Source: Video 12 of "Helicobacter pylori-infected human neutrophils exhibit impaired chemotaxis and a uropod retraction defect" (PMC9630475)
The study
The authors infect neutrophils (PMNs) from healthy donors' blood with live H. pylori (5 bacteria per cell) and film how they move in chemoattractant gradients, comparing infected with uninfected cells, with and without inhibitors of the actomyosin machinery.

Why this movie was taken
It is one of a set combining infection with inhibitors. These PMNs were infected for 8 hours and treated with 15 µM Y-27632, an inhibitor of the kinase ROCKII. Single-panel transmitted-light view of one channel of an EZ-TAXIScan chamber; no fluorescent marker is described. Cells were loaded in the top chamber and 1 µM fMLF was injected into the bottom chamber, so the attractant increases downward. The methods give 3 images per channel per minute for 60 min (181 frames, about 20 s apart). No clock or scale bar is printed.

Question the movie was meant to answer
How do infected, Y-27632-treated neutrophils move in an fMLF gradient, in shape, speed and direction?

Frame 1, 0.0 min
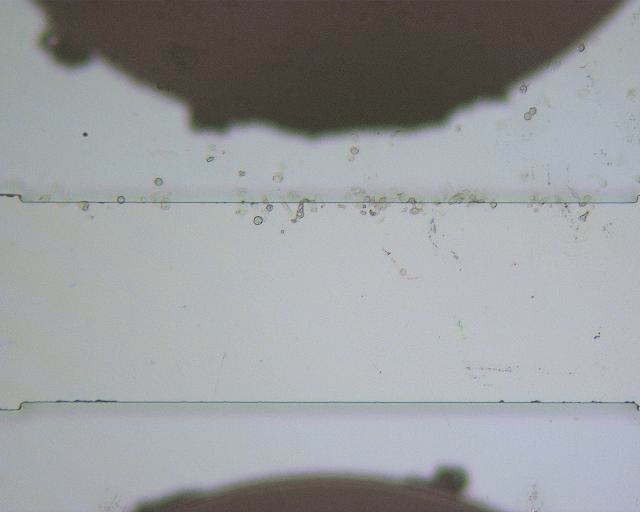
Human neutrophils sense fMLF, a bacterial formyl peptide, mainly through FPR1, a Gi-coupled receptor. In neutrophils generally, Gi signalling drives Rac- and Arp2/3-dependent actin growth at the front, while RhoA and ROCK activate myosin II at the sides and rear. That contraction suppresses stray protrusions and pulls the tail (uropod) off the substrate. Y-27632 blocks ROCK, so myosin light chains should lose phosphorylation; cells may still extend a front but fail to retract the rear. Eight hours with H. pylori could also have altered this machinery beforehand, so the movie tests how infected cells polarise, crawl and steer when ROCK-driven contraction is weakened.

At this moment the population is at the start of the assay. Most neutrophils sit in the loading chamber or along the upper edge of the shallow terrace, and many are round, as expected of cells that have not yet polarised. A few have already crossed the edge; a couple there look angular or elongated, possibly early protrusion, though one frame cannot show movement. The terrace below is almost free of cells: its fine specks and streaks are probably debris, and one rounded body may be a cell. No directed migration can be judged yet, and the fMLF gradient itself is invisible.

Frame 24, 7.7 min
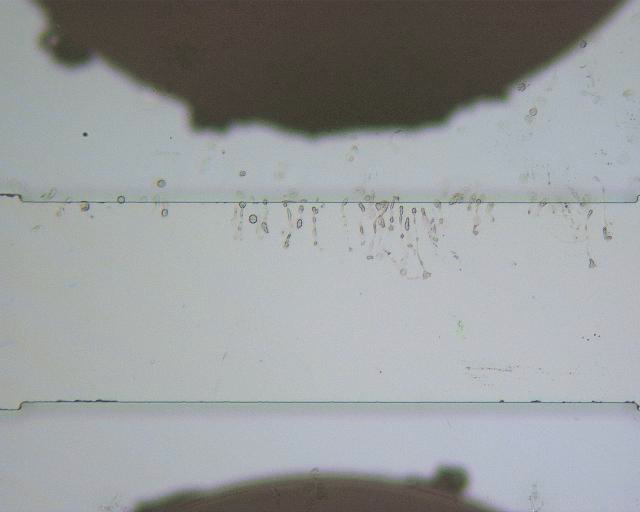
The neutrophils polarise and begin crawling toward the fMLF source, so gradient sensing and front-end actin growth still work after infection with ROCK inhibited. Cells leave the upper edge within the first few minutes and spread down the terrace along mostly parallel paths. The furthest has covered about a third of the terrace, slowing from roughly 5% of its length per minute to 3% after about 5 min.

Several leaders carry a broad front and drag a thin tail that stretches as the cell advances. The furthest cell's reaches almost back to the loading edge, about six body lengths, and ends there in a dense body that may be its own lagging rear or a second cell on the same path. Probably Rac- and Arp2/3-driven protrusion pulls the front forward while weakly activated myosin II fails to contract and release the adherent rear. In mouse neutrophils with reduced RhoA–myosin activity, too, polarisation and protrusion persist while the uropod fails to retract (PMC3808352). The drag could explain the slowing. Infection might contribute too; without the controls this movie cannot separate the causes.

The response is uneven: many cells remain near the edge, and one large round cell just past it barely moves. The rounded body already on the terrace also stays put, so it is an unresponsive cell or debris.

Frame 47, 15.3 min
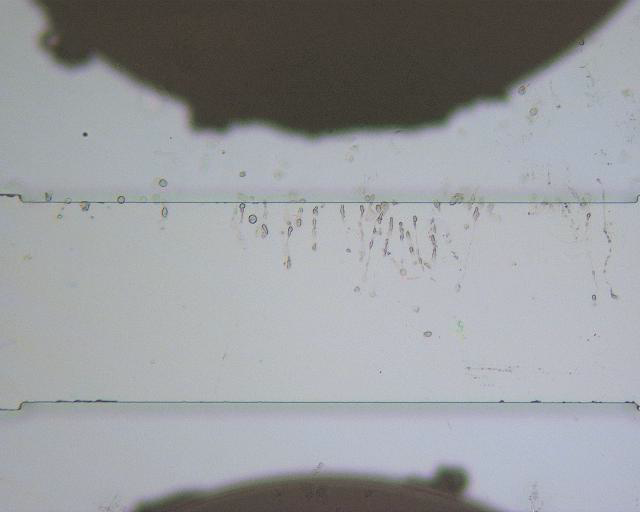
The neutrophils keep steering up the fMLF gradient, but failed rear release now limits many of them more than sensing does. Several still advance while tethered: one draws out a thin tail reaching nearly back to the loading edge, about a third of the terrace. At the far side another lays down a row of beads along its path, probably a membrane tether breaking into remnants, since the beads appear behind it as it moves. Fronts thus keep protruding while ROCK-inhibited rears fail to retract.

The leader escapes this state by breaking its tail. The link behind its body thins and parts at about 9 min, and the strand, with dense knots along it, stays fixed on the substrate instead of being drawn in. The front was therefore torn free, without visible retraction of its rear. It travels on as a compact, rounded cell, now about two-thirds across, and speeds up only modestly, from about 3% to nearly 4% of the terrace per minute, still below its first minutes. Tail drag may thus explain part of its slowing, but not all.

Others lag: many remain elongated near the edge, and the large round cell there is still immobile. The rounded body a third of the way across has not moved since the start, even as cells pass it, so it is probably debris.

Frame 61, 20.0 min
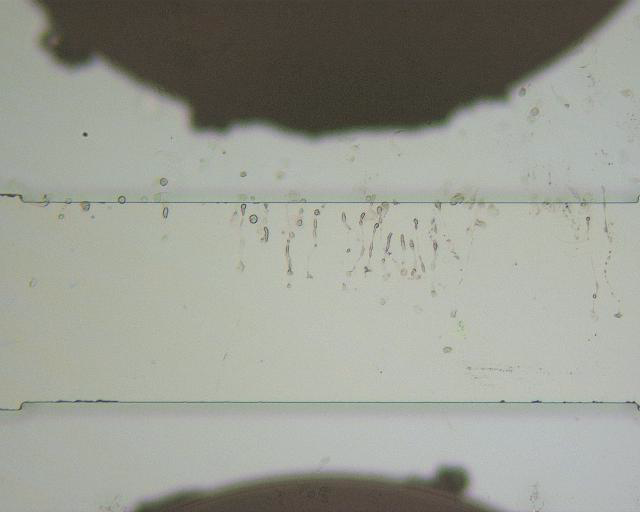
Neutrophil fronts keep advancing up the fMLF gradient, while much cell material stays anchored behind them, so the uncoupling of front and rear is becoming clearer. Near the loading edge, several dense, elongated bodies barely move as thin strands and pale, flattened ends extend ahead. Farther down, one dense round body stays fixed while a pale lobe spreads in front of it. Probably actin-driven protrusion continues, but weak ROCK–myosin contraction cannot bring the rear forward, though some strands may join separate cells on one path.

The cell with the very long tail becomes more compact and advances, mostly before 18 min, as its tail fades. Another leaves its beaded strand in place, which supports deposited tether remnants.

The tail-free leader slows to under 2% of the terrace per minute and drifts sideways slightly farther than it advances, to roughly three-quarters across. A flatter gradient or partly saturated receptors might weaken its steering; the movie cannot tell. The large round cell near the edge remains still.

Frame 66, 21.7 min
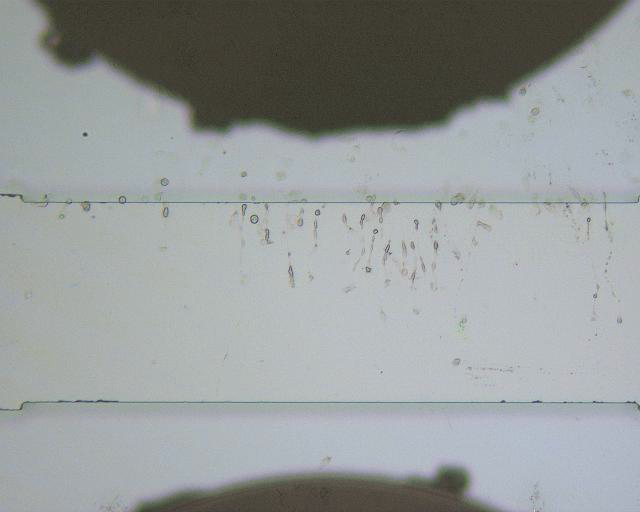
Adhesion at the rear still holds many neutrophils back, but retraction is not wholly lost. In the middle group, one cell with a long dense tail gathers itself into a shorter, thicker body as its rear moves forward, probably through residual myosin II activity or passive elastic recoil. Near the loading edge, by contrast, an isolated cell keeps its dense body fixed while its pale end extends only slightly and obliquely, as much across the fMLF gradient as up it. The tethered cell with the pale lobe also gains almost no ground.

The leader is now about four-fifths across, still compact and tail-free. It moves mostly sideways, then more directly toward fMLF, changing shape as it goes, so it is still repolarising. The cell behind it veers to the same side, suggesting a local cause such as a distorted gradient. A pale cell far from the group drifts slightly the other way, which argues against uniform flow. The large round cell near the edge remains inert.

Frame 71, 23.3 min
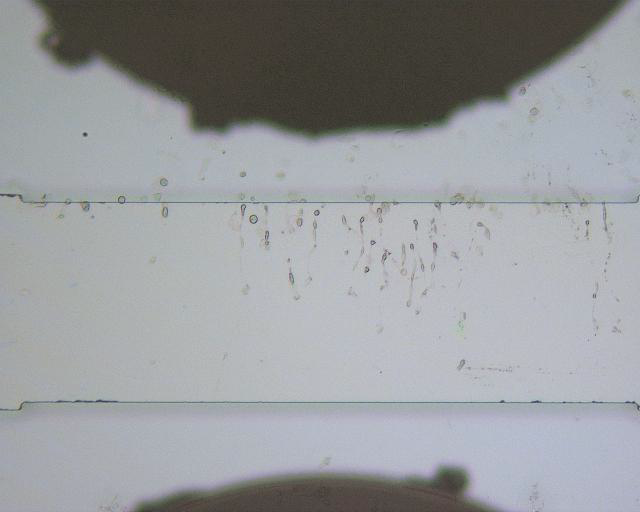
Protrusion now clearly outpaces rear retraction in the middle group. One neutrophil's pale front advances toward fMLF while its dense body hardly moves, leaving a thin strand over a quarter of the terrace long between them, unless two cells share that path. A neighbouring cell repeats this over a shorter distance. The lobe I described as gaining almost no ground now extends while its dense body stays anchored. Actin growth probably continues at these fronts while weak ROCK–myosin tension fails to bring the rear along.

Near that lobe, a compact cell spreads into several short projections and advances only slightly. Reduced contractility may have released side protrusions, although normal turning can look similar.

The leader has almost stopped beside the debris streak. It first stretches across the gradient, then realigns more nearly along it, so it is still reshaping without making progress. Contact with debris could contribute, as could a locally shallow gradient. The follower also stalls beside debris.

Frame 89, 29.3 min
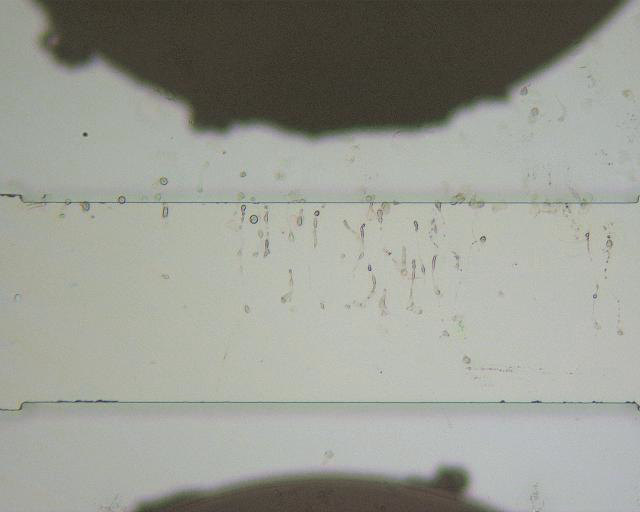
The leader stops holding its course up the fMLF gradient. It edges forward until about 25 min, lying across the gradient, then backs away rounded and ends slightly farther from the source than it started. It can still move, so the fault lies in steering or in local conditions. Debris, a weakened gradient or receptor desensitisation are all possible. The follower remains beside debris, while another cell passes it.

In the middle group, rears partly catch up. The neutrophil with the longest strand brings its dense body forward while its front gains little ground, so rear movement under ROCK inhibition is slow rather than absent. Other fronts, some trailing curved tails, now reach about half the terrace.

Near the loading edge, a curved cell draws its pale lobe and dense rear together and becomes one dense, round body slightly closer to fMLF, another rear that follows. A small pale cell, already separate when the interval begins, travels on ahead of it. At the far side, a dense, stretched cell finishes crossing the loading edge and moves about an eighth of the terrace along the beaded strand left by a predecessor, so late arrivals are still recruited. The anchored rear with the pale lobe there barely advances.

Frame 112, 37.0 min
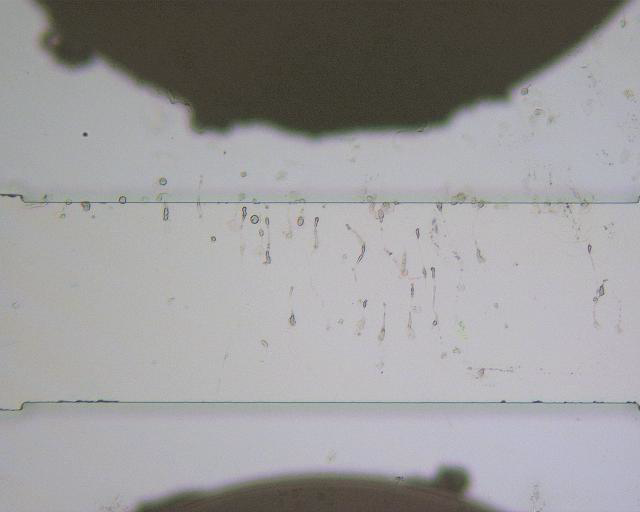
The neutrophils are still driven toward fMLF, but whether each gains ground still depends on whether its rear follows. The recently arrived dense cell at the far side, which has no long tail, moves steadily about a quarter of the terrace, faster than before, with its rear keeping up. It follows its predecessor's beaded trail, whose beads vanish from the path as it passes while a dark knob appears at its own rear, so it probably picks up or drags away the remnants. It ends against the anchored round rear of a tethered neighbour.

In the middle group, one cell gathers its mass into a dense front with a thinning tail. Its neighbour does the opposite: its front extends while its dense rear hardly moves, stretching the strand to about a quarter of the terrace. Rear release under ROCK inhibition is therefore slow and variable.

The leader resumes its advance until about 32 min, then turns back slightly and moves sideways along the debris streak. It is still motile, but poorly steered or deflected locally.

A late starter crosses the loading edge, leaving a thin strand behind, so the attractant probably still recruits cells. The large round cell remains inert.

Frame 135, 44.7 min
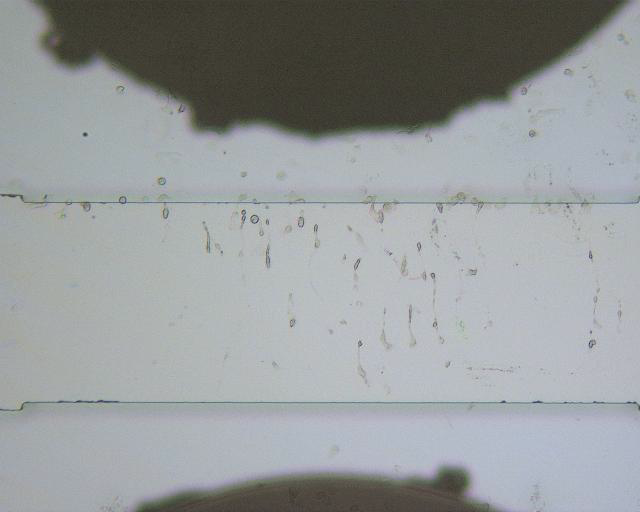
The leader completes the crossing: it leaves the debris streak, turns back toward fMLF at about 4% of the terrace per minute and reaches the far edge by about 40.7 min. It then slips just past the edge and slides sideways along it for about a seventh of the terrace length, so directed movement stops where the gradient presumably ends or flattens. My earlier concern about faulty steering therefore needs softening: its stall was reversible, which fits a local obstacle or a brief loss of polarity better than lasting receptor desensitisation.

The far-side cell also passes its neighbour's anchored rear. It flattens into a pale body at about 42 min, then regains a compact shape farther ahead, so contact did not stop it for long. A small dark knob, briefly left behind, follows it by a thin link, so its rear is being dragged and not deposited.

In the middle group, rear release remains uneven. One dense rear advances behind a pale, spread front, while a neighbour's rear stays fixed as a small lobe pushes beyond its tethered body. Residual myosin II activity probably varies between cells, or adhesion strength does. Another cell shortens and turns across the gradient. The late starter's front advances until about 41 min and then halts, while a dense, stretched body moves up its strand behind it, either its own rear or a second cell.

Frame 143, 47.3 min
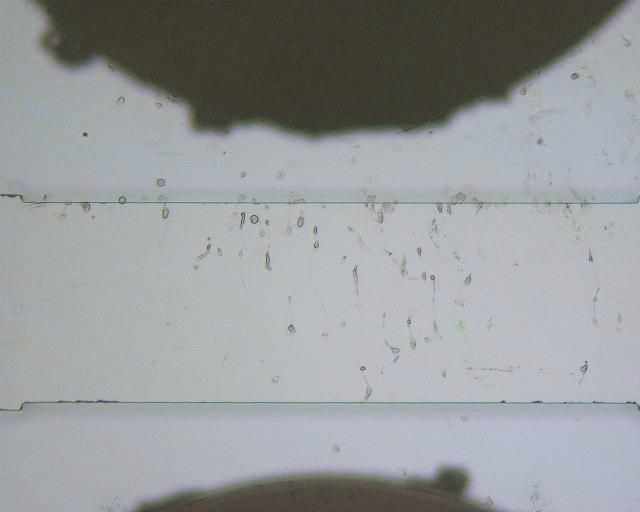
Rear release is catching up with protrusion in several neutrophils, so front and rear are less uncoupled than before. In the tethered cell nearest the far edge, the dense rear advances an eighth of the terrace, about twice as far as the tip of its pale front, so the whole cell shortens by over a quarter. A neighbour's elongated rear gathers into a round body while its front gains little, which suggests slow retraction through residual myosin II or elastic recoil. Another dense body still stays fixed at the end of its long strand.

Steering also recovers in one middle-group cell: it starts across the gradient, realigns toward fMLF, rounds briefly and then elongates again with little net advance. Nearby, a cell with an anchored tail bends its front sideways and forks it, and one near the loading edge sends a long process obliquely. Weak ROCK signalling may let such side protrusions persist.

The far-side cell moves another eighth of the terrace, rounding before it stretches again, and its small dark knob travels with it. Here the rear keeps pace with the front even under ROCK inhibition. The leader leaves the edge zone for the fMLF chamber and stops a short way in. The large round cell remains inert.

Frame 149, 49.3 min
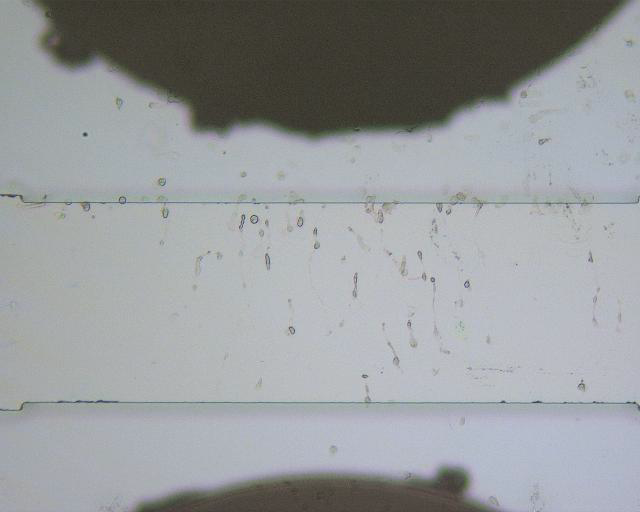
Neutrophil fronts still protrude toward fMLF, and several bodies follow, so weakened contractility slows rear release without abolishing it. The far-side cell advances about a tenth of the terrace, extending a thin oblique process and then rounding up farther ahead, as if each protrusion is tested before the body follows. In the tethered cell nearest the far edge, the pale front reaches the edge and seems to probe just past it, then gains no more, while the dense rear moves up by about 4% of the terrace. The rear is thus closing on a halted front.

The forked middle-group cell drops its sideways branch and realigns with the gradient, its tail end moving up too. Stray protrusions under ROCK inhibition can therefore be withdrawn or outcompeted, which tempers my suggestion that they persist. Near the loading edge, the cell with the oblique process shifts its mass into it, flattens and turns toward fMLF.

Rear anchoring persists elsewhere: two dense bodies barely move on their strands. A pale cell drifts across the gradient, and the large round cell stays inert.

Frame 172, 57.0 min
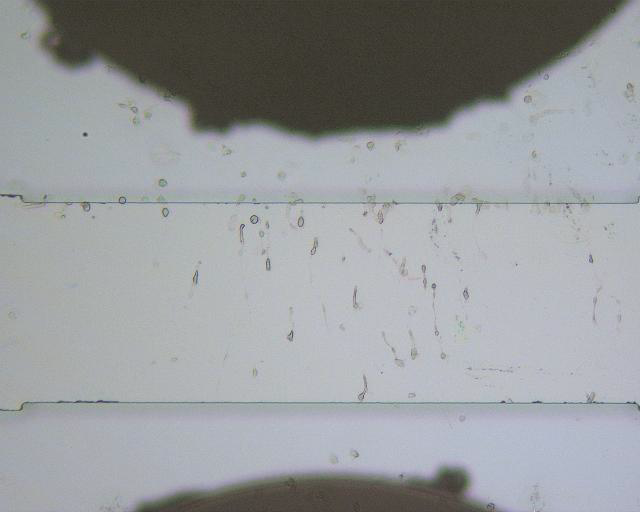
The neutrophils continue to pursue fMLF, with some shedding their rear anchorage while others stay tethered. The bent cell near the loading edge keeps its sideways tail until about 54 min. It then loses this tail and gathers into a dense spindle aligned with the gradient. Nearest the far edge, the dense rear and pale front draw together into a single short-tailed cell. Residual myosin II or elastic recoil could drive either change.

The far-side cell crosses the edge by about 53 min, then returns to it and ends just inside. Sensing may weaken where the gradient flattens, though the step could also deflect it.

Two pale cells without visible tails advance to or near the far edge. One covers almost a third of the terrace through the debris streak, so debris is not always a barrier.

Elsewhere, the long-strand cell keeps its dense body nearly fixed while its pale front condenses into a small round body, possibly a forming fragment. Two neighbouring tethered fronts flatten but gain little. The large round cell stays inert.

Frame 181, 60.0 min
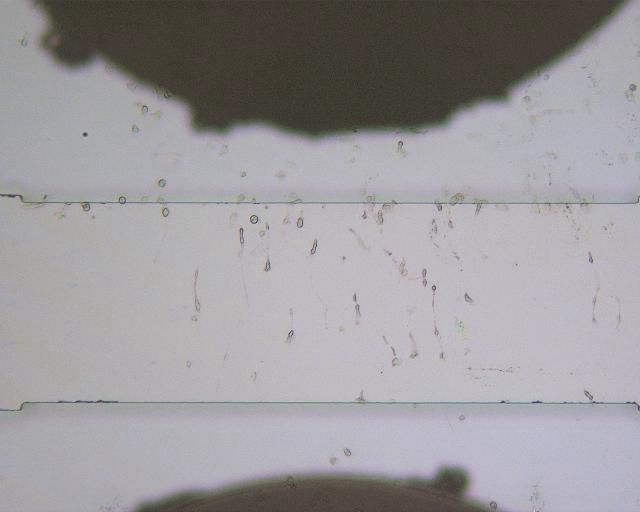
Fronts still outrun rears in some neutrophils at the end of the hour, so ROCK inhibition has left protrusion and sensing working while rear release remains unreliable. A spindle-shaped cell apart from the middle group spreads a pale front about a tenth of the terrace toward fMLF, while its rear follows only about a third as far and the body thins into a strand. A middle-group cell stretches likewise, its dense rear staying behind. The long-strand cell gains almost nothing.

Other cells reorganise. The short-tailed cell at the far edge loses most of its tail as its body reaches the edge and possibly crosses it. The far-side cell stays just inside, holding a forked shape until about 59 min before becoming one oblique spindle, so one axis eventually wins but points poorly along the gradient.

Overall, migration is directed but uneven, with slow, variable retraction. That fits weakened myosin II contraction, but separating drug from infection requires the controls.

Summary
Neutrophils sense fMLF mainly through FPR1, which drives actin-based protrusion at the front. ROCK–myosin II contraction normally pulls the rear along, and Y-27632 weakens it. At 0 min most cells sit round in the loading chamber or at its edge. By 7.7 min cells crawl toward fMLF, several with thin tails. The leader's tail breaks at about 9 min and stays behind on the substrate, freeing a compact cell. By 20 min many have pale fronts extending ahead of dense, nearly fixed bodies on long strands, and one cell has left beaded remnants. From 21.7 min some rears catch up slowly, while others stay anchored to the end. The leader stalls, backs up and drifts sideways between about 20 and 37 min, then reaches the far edge by about 40.7 min, slides along it and stops in the chamber beyond. A few others reach the edge between 47 and 60 min, but most cells on the terrace do not. Protrusion and sensing therefore persist while rear release becomes slow and variable, probably because residual myosin II activity or adhesion differs between cells.

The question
The infected, Y-27632-treated neutrophils move mostly toward fMLF, but unevenly. Many are stretched, with persistent tails and separated front and rear masses (20.0, 29.3, 47.3 and 60.0 min); a minority are compact. Speed varies from nearly zero to one crossing in about 40 min. That is roughly 6–7 µm/min if the terrace is the usual 260 µm, an assumption without a scale bar. The leader reaches about 5% of the terrace per minute early and 3–4% in later runs, but loses much time to stalls. Most paths follow the gradient, with sideways or reversed episodes, notably the leader's at 29.3 min.

The paper's companion 8-hour movies put this in context. The first cells reach the far edge at about 10–12 min with neither infection nor drug, and at about 18 min with either alone. Long strands also form early with the drug alone, but most of those cells are compact and far across by 20 min. Drug and infection together thus look worse than either alone, though each movie shows one channel and donors may differ.

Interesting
Dense bodies often lag behind pale fronts (20–60 min). The dense part may hold the nucleus, which weak contractility cannot bring forward; some pairs could be separate cells. The leader, torn from a strand with a dense body at its far end (about 9 min), might even be an anucleate fragment. Confidence is moderate for the lag and low for fragmentation. Nuclear and membrane dyes would test both.

Compact, tail-free cells travel among tethered neighbours. With only five bacteria per cell on average, infection load may vary, as may residual myosin activity or adhesion. One such cell follows a predecessor's beaded trail, and the beads vanish as it passes (30–37 min), so neutrophils may collect each other's remnants. The difference between cells is clear, its cause a guess. Labelled bacteria, phospho-myosin staining and integrin blockade after tracking would help.

The leader loses direction near the source, then recovers; another cell crosses the far edge and returns (about 53–57 min). Flattened gradients, obstacles or transient receptor desensitisation could explain this. So could easier repolarisation: in neutrophil-like cells, myosin II at the rear suppresses receptor input and limits reorientation (PMC8595366). Confidence is low, with few cells. A fluorescent gradient tracer, a cleaner terrace and varied fMLF doses would distinguish them.

